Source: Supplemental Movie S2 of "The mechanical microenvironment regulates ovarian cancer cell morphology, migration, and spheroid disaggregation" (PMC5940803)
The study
The authors grow SKOV3 cells, a human epithelial ovarian cancer line, on fibronectin-coated polyacrylamide hydrogels of defined stiffness, and examine cell shape, contractile force and migration, as well as the behaviour of multicellular spheroids.

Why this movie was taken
It is part of a test of a local, directional mechanical stimulus on single migrating cells. Untreated SKOV3 cells were plated on a 25 kPa gel and left to adhere overnight. A hooked glass micropipette was lowered onto the gel about 20 µm from a chosen cell, and the gel was pulled about 20 µm, perpendicular to the cell's direction of travel. The stretch was then held. Single-panel phase-contrast imaging, with no fluorescent marker. In this assay images were taken every minute, before the stretch and for 80 min during it; the movie has 94 frames. No clock, scale bar or stretch arrow is visible in the first and last frames, so the exact frame of the stretch and its direction in the image are not known.

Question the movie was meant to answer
What, if anything, happens to the cell's shape, position and direction of travel before and during a sustained local stretch of the gel?

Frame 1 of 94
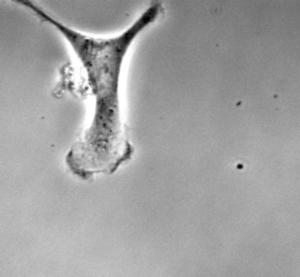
This SKOV3 cell, stretched out on a stiff fibronectin-coated gel, is already polarised, with a broad, thin lamella at one end and two long, narrow processes at the other. In crawling cells generally, actin polymerisation pushes the front outward, integrin adhesions grip the fibronectin, and myosin II pulls against those grips, hauling the body forward and eventually detaching the rear. The lamella here fits an active front: it is flat and fan-shaped, and its dark, thickened margins are probably ruffles, where membrane has lifted off the gel. The smoothly concave edges between the lamella and the two processes suggest a cortex under tension, strung between a few strong adhesions. The bright phase halo along the flanks shows that the cell body is much thicker than the front; it holds dark granules, probably vesicles or lipid droplets, and the nucleus probably lies in the paler, wider part nearer the processes.

Travel is therefore probably toward the lamella, although one frame cannot show movement, and the processes could also be competing protrusions. The experiment asks whether pulling the gel to one side, which loads adhesions through the substrate, makes the cell redirect its protrusion and turn. No pipette is visible, so this is probably the unstretched baseline.

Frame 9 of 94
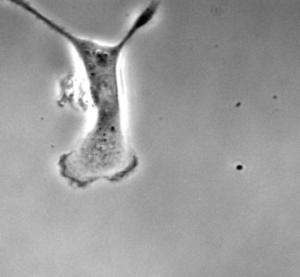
The cell is crawling toward its lamella, which settles the direction of travel: the two processes are behaving mainly as trailing tails, not rival fronts. Over about eight frames (roughly 8 min at one per minute), the lamella advances and widens equally to both sides into two ruffling lobes with a lagging notch between them, suggesting that actin-driven protrusion is stronger toward the two corners than in the middle.

The rear follows. The concave edge between the tails moves forward and the body narrows, while one tail thins to a strand at its base, leaving a dark, thick swelling farther out. Its outer tip flickers, drawing in to a blunt end about five minutes in and then putting out a thin veil again, so it probably still grips the gel and protrudes weakly while myosin-driven contraction and forward transport drain cytoplasm from its base. The nucleus, now a clearer oval, moves forward too, and dark granules gather behind it, probably vesicles. Material stuck to the flank is carried along at about the pace of the body.

Marks beside the cell barely shift, so no gel stretch is evident; this is probably still baseline migration.

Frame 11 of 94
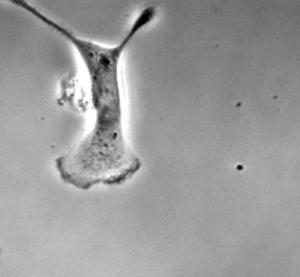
The cell keeps its heading and keeps spreading its front, while the tip of its swollen tail flickers. The thin veil at that tip, which still reached the field edge at frame 9, is drawn in to a blunt, rounded end by frame 11. The same tip was blunt for a moment about five minutes earlier and then re-extended, so this is more likely another turn of weak protrusion and retraction than the release of the tail. Myosin-driven tension probably peels its outermost adhesions each time, while the swelling itself hardly moves and the other tail remains stretched, so both still anchor the rear.

At the front, both corners edge outward and the lagging notch partly fills, giving a more continuous ruffling margin. Dark granules on both sides of the nucleus shift forward while the marks on the gel shift only slightly, so cell contents are following the lamella. The debris at the flank pauses over these two minutes, but it had kept pace with the body before, so it may still be attached to the cell.

No gel stretch is evident.

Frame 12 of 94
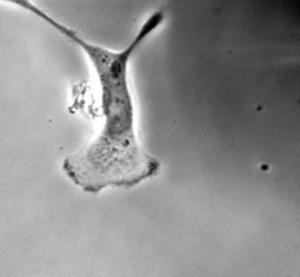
The gel has now almost certainly been pulled across the cell's path, toward the flank opposite the clinging debris. All clear marks shift that way, and those nearer the darkened side of the field, where the pipette probably casts its shadow, shift up to about three times as far as those on the debris side. The shift is largest level with the lamella and smaller level with the tails. Such gradients mean the gel is being stretched and not just displaced, most strongly beside the cell's front.

The cell, gripping fibronectin through its adhesions, is carried along intact, both tails included. Most of its sideways jump is therefore passive. The lamella widens toward the pull, its near corner moving farther than the gel gradient alone would predict and bearing a thicker, dark ruffle. The opposite corner also lags the gel by spreading outward, and the nucleus and forward lobe gain more than in earlier one-minute steps. The simplest reading is ordinary crawling over a gap somewhat longer than a minute while the gel was being pulled; early protrusion toward the pull cannot be excluded, so a turn cannot be claimed.

The middle of the front barely gains. Debris moves with the body more than with nearby marks, so it is probably tethered to the cell.

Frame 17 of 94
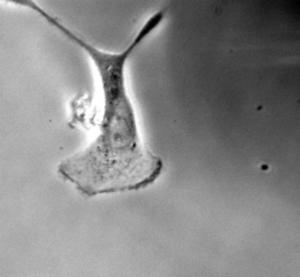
With the stretch held, the cell keeps crawling along its original heading and does not yet turn. Gel marks on both sides stay put, so this movement is the cell's own rather than passive carriage.

Actin-driven protrusion now gains most in the middle of the front, filling the notch into a nearly continuous edge. Both corners creep outward by similar small amounts, which weakens the hint of early protrusion toward the pull. The corner on the pulled side does keep a thick, dark ruffle, while the opposite one flattens to a thin, angular edge, perhaps an early asymmetry.

The nucleus travels farther than the leading edge, moving into the base of the lamella and bulging the pulled-side flank. Dark granules follow as the body behind it narrows, probably through actomyosin contraction and drag from the advancing front. Both tails remain stretched, and the swollen one hardly moves, so it probably still grips the gel. The debris advances with the body, supporting a tether.

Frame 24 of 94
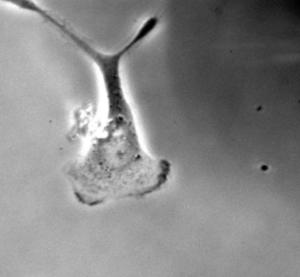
The cell's front is becoming lopsided toward the pull while the stretch is held: the corner on the pulled side keeps creeping outward and builds a thick, curled ruffle, whereas the opposite corner briefly thickens, then loses its dark margin and draws inward over the last few minutes. Gel marks stay put, so the cell is doing this itself. The pulled-side corner spreads only slightly faster than it did before the stretch, so the asymmetry comes mostly from losing the far corner. Protrusion may be sustained where adhesions face the pull, but ordinary competition between ruffles could look the same. The rest of the front still advances, including the forward lobe on the far side, so the cell has not turned.

The nucleus, with a dark spot that is probably a nucleolus, keeps moving into the lamella and looks rounder as it leaves the narrow body. Dark granules bunch closely behind it while the neck thins, consistent with contraction from the rear. Beside it, a bright, rounded knob of the flank debris starts to press into the cell margin. The swollen tail now slides slightly inward, so its grip is probably slipping; the other remains stretched.

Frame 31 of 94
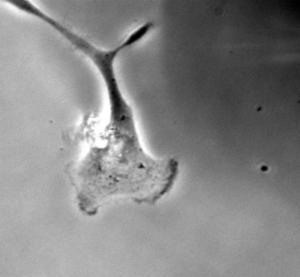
The cell's front is splitting into two competing lobes while the stretch is held, and it has still not clearly turned. The middle stops advancing and becomes concave, reopening the notch that had filled earlier. The pulled-side lobe spreads outward behind a long ruffle. The opposite lobe pushes forward at least as far but narrows, while its outer flank loses its ruffle. Actin-driven protrusion therefore favours the pull in breadth, but not exclusively, so spontaneous lobe competition remains possible.

The rear is reorganising too. The swollen tail slides farther inward and tapers, while the fork shifts toward the other tail, which thickens near its base. The neck now bends toward that tail, probably because it carries more of the rear tension as the swollen tail's grip slips. The resulting tilt of the body is thus partly a rear effect, not proof of steering.

Granules keep moving forward. The nuclear outline becomes indistinct as the bright knob of flank debris indents the cell beside it and bright, vacuole-like spots appear around it; the cell may be starting to take the debris in, or may only be sliding under it. Gel marks remain still.

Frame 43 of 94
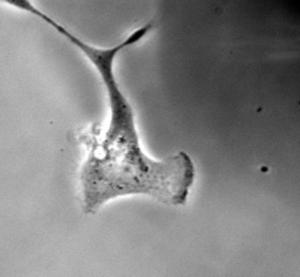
The cell is now turning its front toward the pull: the two-lobe competition of the last note resolves in favour of the pulled side. The opposite lobe loses its dark ruffle within about the first six frames, stops advancing and shrinks to a narrow point, while its outer flank draws inward. The pulled-side lobe sheds the ruffle on its forward margin, then advances steadily sideways behind a compact, pull-facing ruffle, only a little faster than before. Between them the old leading edge becomes a smooth, concave arc, probably contractile cortex strung between two adhesive corners.

The turn thus comes mainly from losing forward protrusion while sideways protrusion persists. Loaded integrin adhesions may be what sustains it: fibroblasts on strain gradients move faster toward higher strain, and depend on integrin and vinculin to do so (PMC11301061). Spontaneous lobe selection could look similar in one cell. Gel marks hold still, so this is active.

The nucleus shifts only slightly and has not followed sideways, but granules line up on its pulled side. The bright knob of debris rounds off into a separate, ring-like body lying over or inside the cell beside the nucleus, as the debris outside dwindles, so the cell has perhaps engulfed a piece. Behind, the longer tail thins and beads, while the swollen tail nearly stalls, suggesting it still grips.

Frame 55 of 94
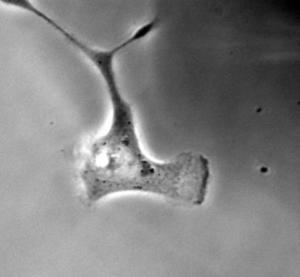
The turn is consolidating: the pulled-side lobe is now the cell's only active front and crawls sideways at a steady pace through all twelve frames, while gel marks hold still. Its curled ruffle flattens into a nearly straight, pull-facing margin. A sweep of ruffling around the forward corner fades within a few frames, so protrusion keeps its sideways heading. The opposite corner shrinks back toward the body and the old front arc edges rearward, which suggests that its cortex is contracting. Such persistence makes transient lobe competition less likely, though one cell cannot prove that the stretch steered it.

The cell body lags. The nucleus barely moves sideways, but scattered granules gather into a compact cluster between it and the new front, perhaps because microtubule transport is realigning.

The swollen tail now creeps outward as its base thins, so it is not simply retracting, as I earlier suggested; it may be re-extending. The long tail also thins but stays stretched, so the rear remains on the old axis and the cell is bent.

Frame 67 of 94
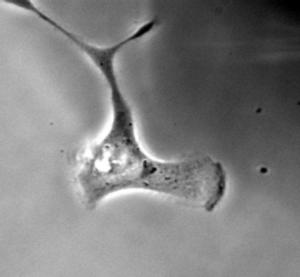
The cell keeps crawling toward the pull, but it is elongating more than relocating. The pulled-side front advances at a nearly constant pace while gel marks stay still, so this is sustained active protrusion. The nucleus and the fork of the tails hardly follow, and the lobe between nucleus and front lengthens. Actin-driven spreading is therefore outpacing the traction needed to swing the body round, probably because rear adhesions still hold.

The straight front margin bows outward. A dense ruffle at its rearward corner comes and goes, and by the end the dark ruffling favours the corner nearer the original heading, tilting the front slightly that way. Small granules spread into the lengthening lobe, but the main cluster stays against the nucleus.

The opposite corner has stopped shrinking and edges slightly forward, so it probably remains an anchor. The membrane between the tails creeps rearward and the swollen tail's base thickens, so the draining I described has at least paused and the rear shows no release.

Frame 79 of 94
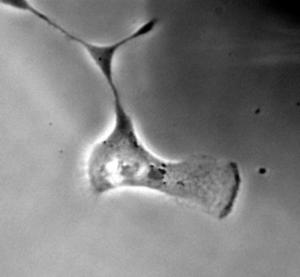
The cell body has begun to follow its front toward the pull, so elongation is giving way to relocation. The pulled-side front advances at much the same pace throughout, but the nuclear region and granule cluster move sideways mainly in the second half. Over that period the opposite flank rounds up and draws inward, and its corner shrinks back toward the body, so the anchor I proposed there is now yielding. Fine strands beside that flank are probably retraction fibres left as adhesions peel off under myosin-driven tension. The clinging debris is no longer distinct there.

The old rear is being stretched out. The neck thins to a strand as cytoplasm probably drains from it, leaving a small triangular pool at the fork, while both tails stay in place, apparently still gripping.

Ruffling flickers between the two front corners and ends spread along the margin. With the gel marks nearly still, this is active repolarisation, consistent with steering by the stretch.

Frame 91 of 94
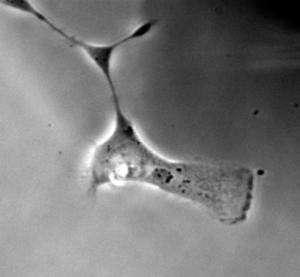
The cell keeps migrating toward the pull, and its front again outruns its body. The pull-facing margin advances at a nearly constant pace, with its forward corner catching up so that the edge straightens and faces the stretch more squarely. Ruffling alternates between the two corners and ends as a thin, beaded rim, yet the advance does not slow, so steady lamellipodial actin assembly probably drives it.

The nuclear region follows by roughly half as much, so the cell is relocating and elongating at once. The far flank draws in modestly, leaving a sharper corner with fine strands still reaching the gel, consistent with retraction fibres and adhesions that are only partly released.

Dark granules loosen from the compact cluster and spread into the lobe, while a few behind the nucleus move back toward the neck, so transport is not purely forward. The neck and both tails stay taut. Small spurs and beads come and go at different places along the long tail, so its membrane is active without forming a new front. Gel marks drift together only slightly, so the persistent turn is active, but the rear has not detached.

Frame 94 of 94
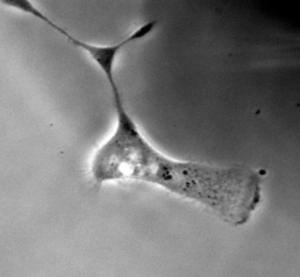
The cell ends the movie still crawling toward the pull, about 80 minutes after the stretch. Gel marks share a small, nearly uniform shift, so this is field drift rather than new stretching. Once that is allowed for, the front still gains ground on a stationary mark, and its rearward corner, the one on the tail side, almost reaches it. The middle of the margin bows outward as ruffling concentrates there, while the forward corner rounds off, consistent with ongoing actin assembly. The nuclear region shifts a little with it.

The far flank barely moves apart from a slight drawing-in of its corner, where fine strands persist. Phase-bright spots around the nucleus shift and change within minutes, perhaps vacuoles, taken-up debris or local thickening. The spur on the long tail is largely reabsorbed, so it was not a lasting new protrusion.

Overall, the cell kept advancing both forward and toward the pull at first, then lost its far corner and its forward lobe in turn, until only the pull-facing front remained. It turned over tens of minutes without freeing its old rear. This fits mechanical steering toward stretch, but one cell without an unstretched control cannot exclude a spontaneous turn.

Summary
A crawling SKOV3 cell generally pushes its front out by actin assembly, grips fibronectin through integrins and pulls its body forward with myosin. Times assume one frame per minute. During baseline (frames 1–11), this cell crawled toward its broad lamella, spreading both corners equally and trailing two tails. Between frames 11 and 12 the gel was almost certainly pulled to one side, most strongly level with the lamella, carrying the adherent cell with it. For about the next 20 min the cell still advanced forward while its nucleus moved into the lamella, and the pulled-side corner kept spreading while the far corner stopped (about frame 19) and drew in. By frame 31 the front had split into two lobes; at about frame 34 the forward lobe stopped. By frame 43, about 30 min after the pull, the pulled-side lobe was winning. From then to frame 94, about 80 min after the pull, one front advanced steadily toward the stretch, ending tilted slightly toward the old heading. The body followed only partly; the neck thinned to a strand, and both tails stayed attached.

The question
Partly answered. Before the stretch the cell was elongated and moved toward its lamella (frames 1–11). Frame 12 shows mainly passive sideways displacement, with gel marks shifting up to about three times as far on the pulled side. Under the held stretch the cell kept its forward advance to about frame 34 while already extending toward the pull, then redirected its front by nearly a right angle (frames 43–94). It became bent and very elongated, and its front moved much farther than its nucleus or rear. Gel marks drifted only slightly and together, so the turn was active. In a companion movie (S3; treatment not stated here) another cell also turned toward a visible pipette over tens of frames after the gel near it was pulled. Timing and direction fit steering by stretch, but a short baseline, no unstretched control, a pull direction inferred from marks, and pulled-side spreading that began before the pull mean a spontaneous turn is not excluded.

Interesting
1. The rear stays anchored while the front turns. The swollen tail slides inward (frames 17–37), then creeps back out (43–73), and the neck drains to a strand, leaving a small pool at the fork (67–94). Tail adhesions may be unusually stable, making turning a matter of building a new front without releasing the old rear. The observation is firm, the cause uncertain. Test: image paxillin and traction forces, and cut the neck by laser.

2. The turn comes more from losing rival protrusions than from speeding up the winner (frames 12–43). The pull-facing edge advances only about 1.3 times its baseline rate at first and 1.6 times later, while the far corner and then the forward lobe stop. Stretch may sustain the adhesions facing it, letting that lobe win; fibroblasts move faster toward higher strain in an integrin- and vinculin-dependent way (PMC11301061). Moderately unsure. Test: Rac and RhoA biosensors in many stretched and unstretched cells, with focal adhesion kinase inhibition.

3. The cell may have taken in part of the clinging debris. A bright knob of it presses into the margin (frames 20–31), rounds off into a separate ring-like body beside the nucleus (34–46) and then moves with the nucleus, while the debris outside dwindles and is gone by about frame 75. It could still lie on top of the cell, and other bright bodies could be unrelated vacuoles. Low to moderate confidence. Test: labelled beads, membrane dye and confocal sections, with uptake inhibitors.

